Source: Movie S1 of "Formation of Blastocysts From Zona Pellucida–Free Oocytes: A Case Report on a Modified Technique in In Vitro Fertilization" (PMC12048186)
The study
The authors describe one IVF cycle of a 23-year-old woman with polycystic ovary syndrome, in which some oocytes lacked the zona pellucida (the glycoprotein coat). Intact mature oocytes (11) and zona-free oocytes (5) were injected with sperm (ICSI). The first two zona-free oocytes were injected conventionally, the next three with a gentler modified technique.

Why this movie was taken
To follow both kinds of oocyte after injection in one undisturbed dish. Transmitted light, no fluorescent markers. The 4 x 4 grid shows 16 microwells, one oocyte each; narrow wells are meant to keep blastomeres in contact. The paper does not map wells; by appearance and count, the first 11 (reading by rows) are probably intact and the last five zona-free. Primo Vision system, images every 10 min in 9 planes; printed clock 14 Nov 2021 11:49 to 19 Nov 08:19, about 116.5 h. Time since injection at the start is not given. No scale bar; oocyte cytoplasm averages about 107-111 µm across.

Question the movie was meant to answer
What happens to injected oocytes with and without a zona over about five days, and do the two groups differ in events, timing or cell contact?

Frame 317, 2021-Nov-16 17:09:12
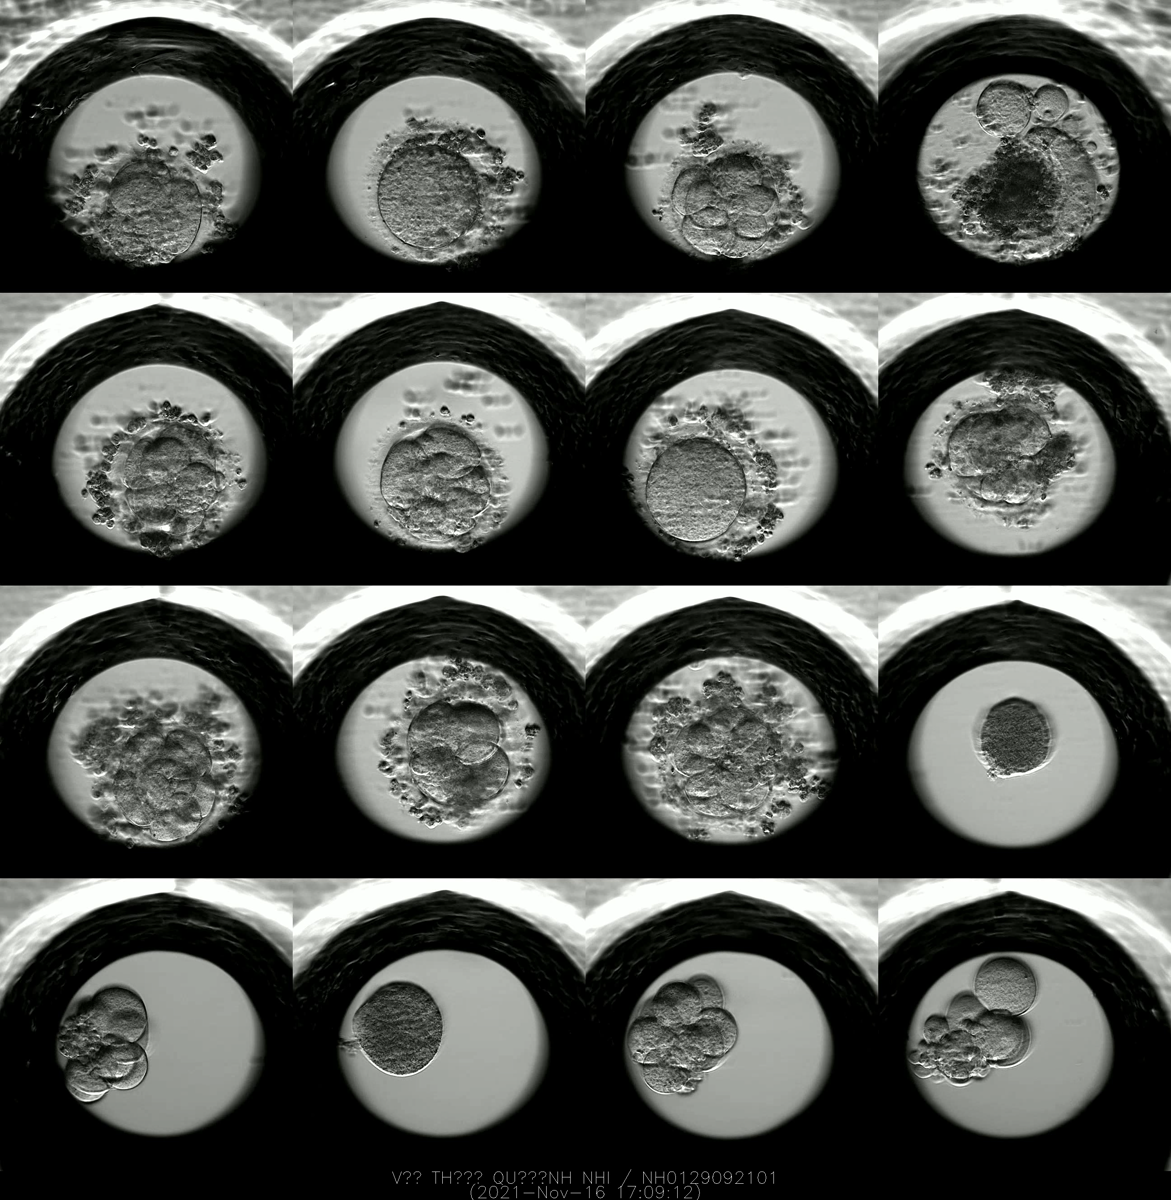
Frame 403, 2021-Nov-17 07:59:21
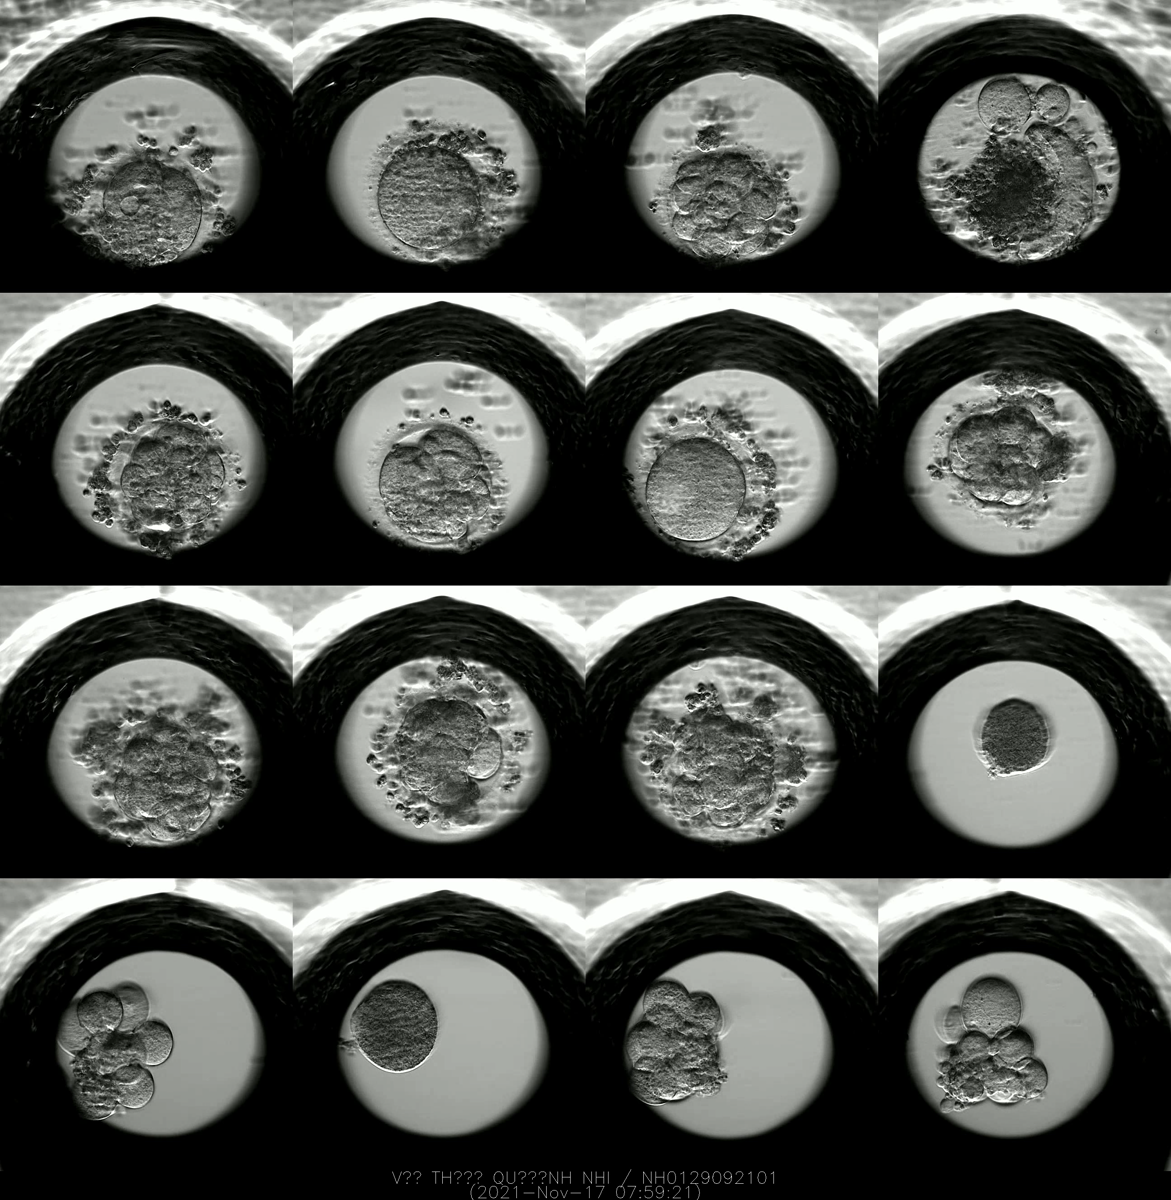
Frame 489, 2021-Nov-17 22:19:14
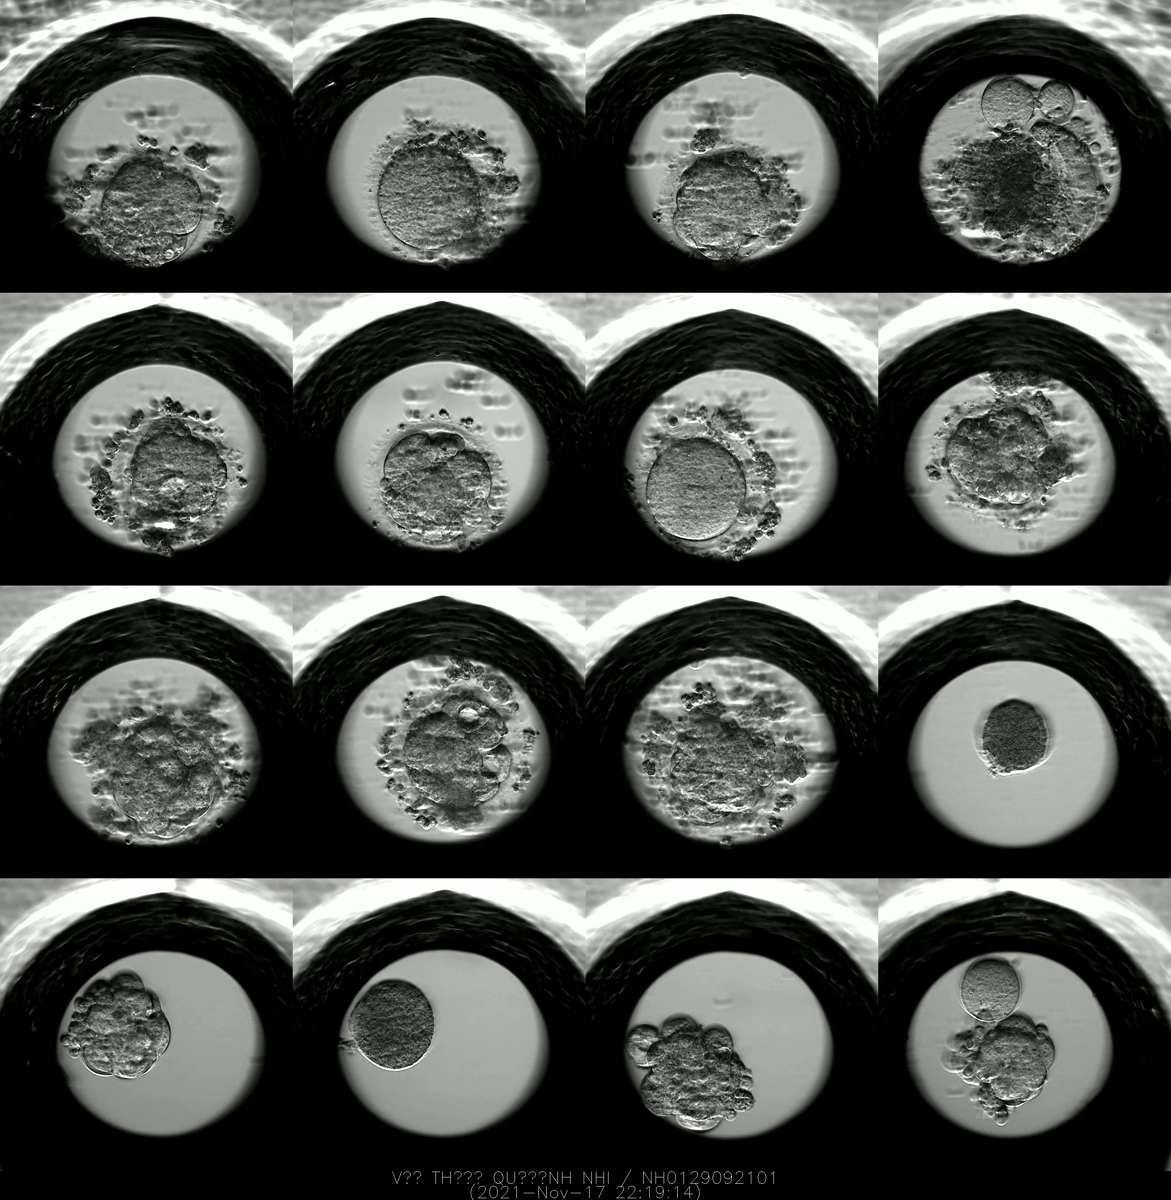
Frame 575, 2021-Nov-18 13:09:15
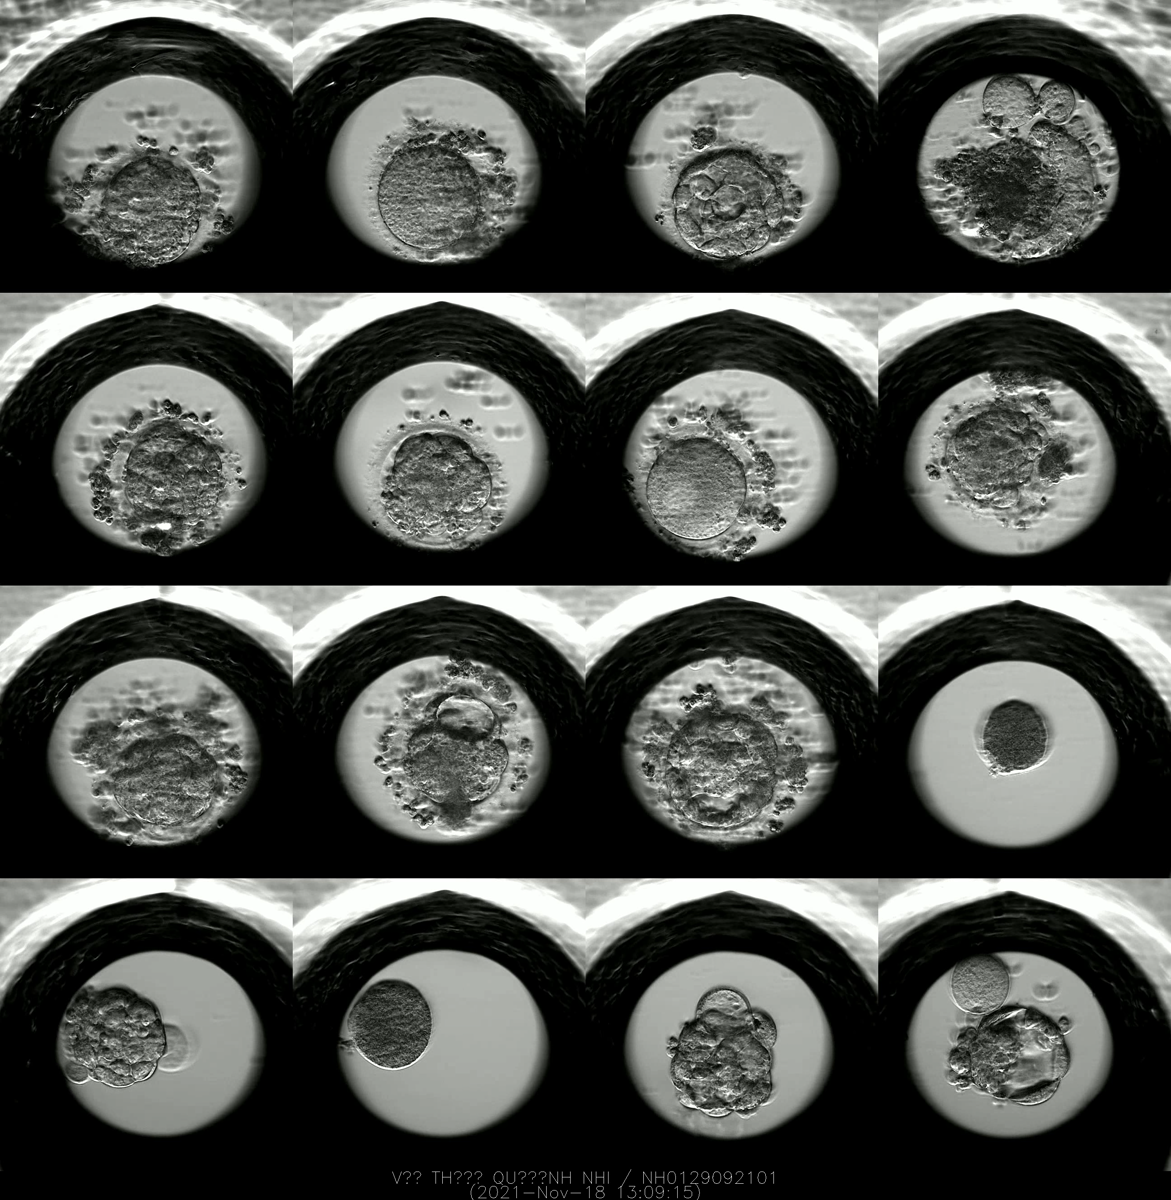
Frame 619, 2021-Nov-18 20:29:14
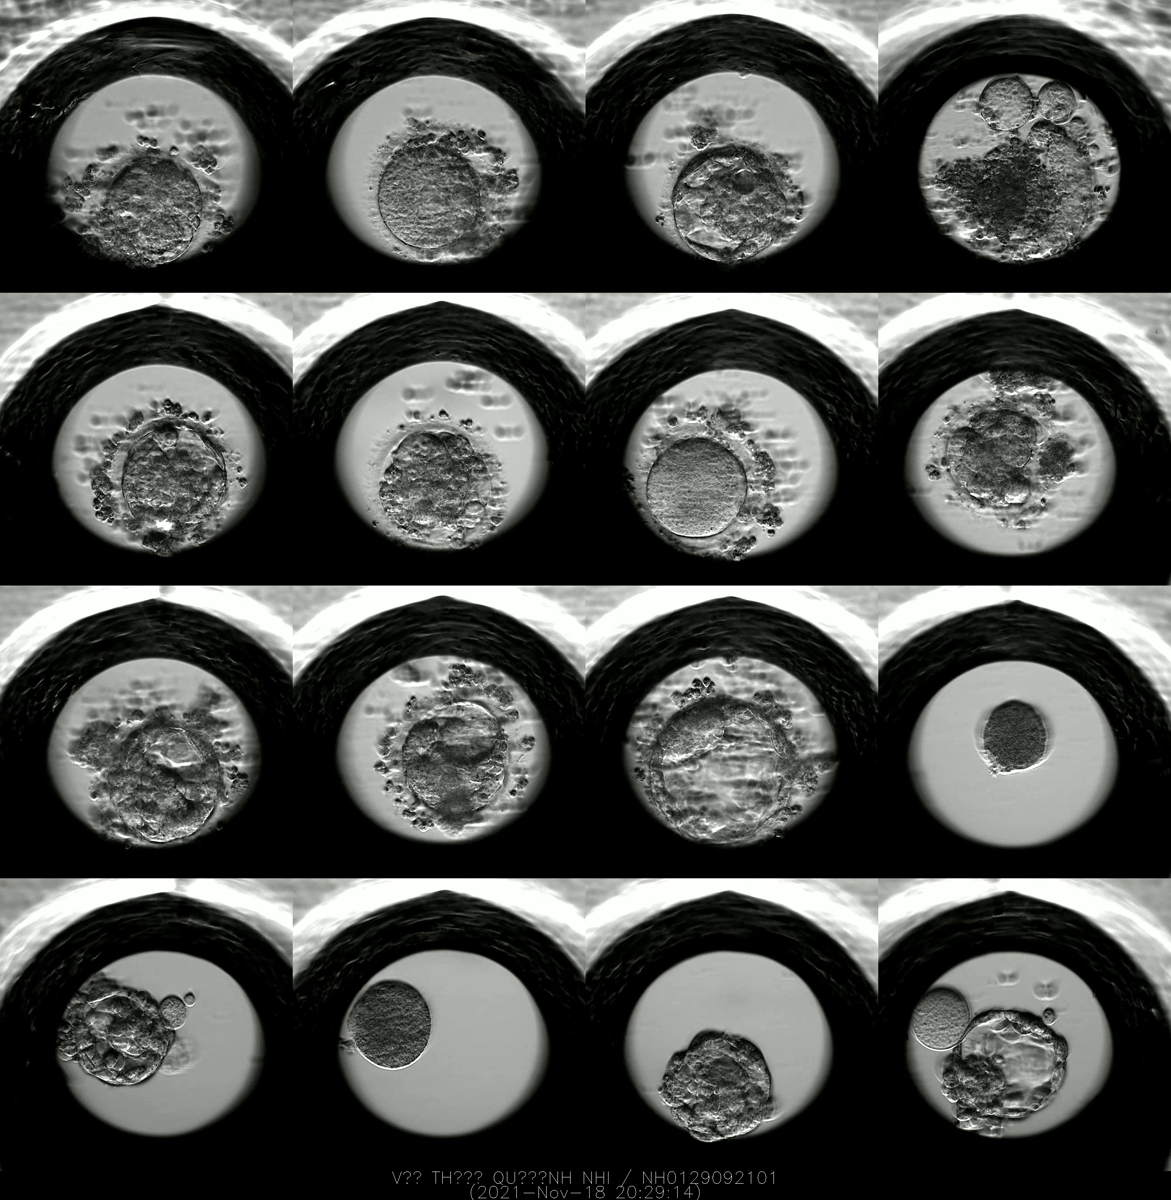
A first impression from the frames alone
A blastomere attempts cytokinesis, re-fuses, then survives over 60 h without dividing while attached to a blastocyst. Seen: the cell lobes and returns to one sphere of similar size, then remains smooth, round and in contact through compaction, cavitation and two collapse cycles. Established: failed cleavage occurs in human embryos. Inference: re-fusion could leave the cell binucleate or tetraploid and permanently arrested. Its long integrity suggests arrest rather than death, and the continuing contact suggests a residual adhesion or bridge even though it never flattens into the epithelium.

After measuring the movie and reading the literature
Large embryo cell lobes, rounds up, never divides
In one human embryo without its coat, a large cell in which no nucleus could be seen lobed as if to divide, rounded up again at the same size, and then stayed an intact undivided ball beside the embryo for 65 hours while the other cells built a blastocyst.

The decisive test, DNA or nuclei through focus, cannot be run on this movie, and the nearest substitute went against the first reader's mechanism: no nucleus was recognised in the cell at any inspected time.

The observation itself holds, for one cell in one of three developing zona-free embryos. In the last well a large round blastomere became lobed from about frame 285, seemingly into three parts at 291-299, and was a single sphere again at 307-309, about 3.3-4 h later. The best fit gives radius 34.3 px before and 34.5 px after; another gives slightly less after, and one poor fit was inconsistent. None suggests loss of a daughter. The sphere then stayed single and apparently in contact for 64.8 h while the others compacted and cavitated. Its texture kept changing, unlike two degenerate oocytes. Two of twelve late frames gave high matches and the last patches were darker, on shaded or rim positions, so integrity is best supported up to about frame 660.

By continuity, the sphere is the smaller of the first two blastomeres, still whole when its sister divided at 181-183. It may have lobed once before, at about 211-247. Its sister showed a nucleus in about 17 of 26 two-cell frames, and all four two-cell blastomeres in wells 13 and 15 showed one; this cell showed none in 26, nor later.

I therefore slightly favour a large anucleate cell deforming by surface contraction (about 50%) over failed cytokinesis of a nucleated cell (about 42%). Enucleated mouse fragments are reported to deform extensively (PMC8982894). Limits are the single merged plane, imperfect focus, scoring by eye, and overlap between 183 and 255. Ploidy, arrest and a residual bridge are untested.

The source paper reports no abnormal cleavage in zona-free embryos, naming reverse cleavage. This embryo at least looks like an exception. Figure 2 shows the sphere without comment; Figure 1 concerns oocytes and injection.

In kind this is known: reverse cleavage in 400 of 1,453 blastocysts (PMC9356443), excluded or extruded cells in 319 of 835 (PMC10772106), and blastomeres without apparent nuclei (PMC5982554). What remains is one clear 65-h history, and a hint that an anucleate cell can imitate reverse cleavage. The original nine focal planes could test it.

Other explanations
1. Failed cytokinesis of a nucleated cell (true reverse cleavage; the first reader's view): about 42%. For: furrows form and regress, size conserved, timing near other cleavages, and it is common in human embryos (PMC9356443). Against: no nucleus recognised before (0 of 26 two-cell frames) or after.
2. Daughters fully separated and re-fused: about 5%. No complete separation seen; 20-min sampling and overlap leave room.
3. Daughters stacked in depth or neighbours crossing: about 3%. Against: similar size before and after, one outline through 65 h of movement.
4. Spliced frames: not for this event; the printed clock advances about 20 min per kept frame.
5. Dead, fixed cell throughout: unlikely, but frames after 661 are less certain.

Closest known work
Nearest: PMC9356443 (opened, passages): reverse cleavage, including blastomere fusion and failed cytokinesis, in 400 of 1,453 biopsied blastocysts; it also discusses exclusion of abnormal cells. Same: the appearance and blastocyst outcome. Left as new: one cell followed for 65 h outside a zona, with no visible nucleus.
PMC10772106 (opened, passages): excluded or extruded cells in 319 of 835 blastocysts. Same: exclusion. Differs: no single-cell history in the passages read.
PMC5982554 (opened, passages): human blastomeres with no apparent nucleus on days 2-3 and poorer blastocyst formation. Same: the no-nucleus feature. Differs: no account of lobing or fate in the passages read.
PMC8982894 (opened, passages): enucleated mouse 2-cell fragments deform extensively. Same: possible mechanism. Differs: experimental, mouse.
PMC10310642 (abstract only): arrested cells expelled from blastocysts.

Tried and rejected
Stacked daughters or overlap: disfavoured by similar radius and single outline. Splice: clock regular. Checks gave no output; a check fits poor. Texture test with misplaced control patches redone; late frames rechecked, with two high values and darker patches kept in the report. Search for one or two nuclei: none recognised, which led me to demote failed mitosis from first place. Growth at 249-255 as fusion with a neighbour: not supported; the lens is overlap with cells below.

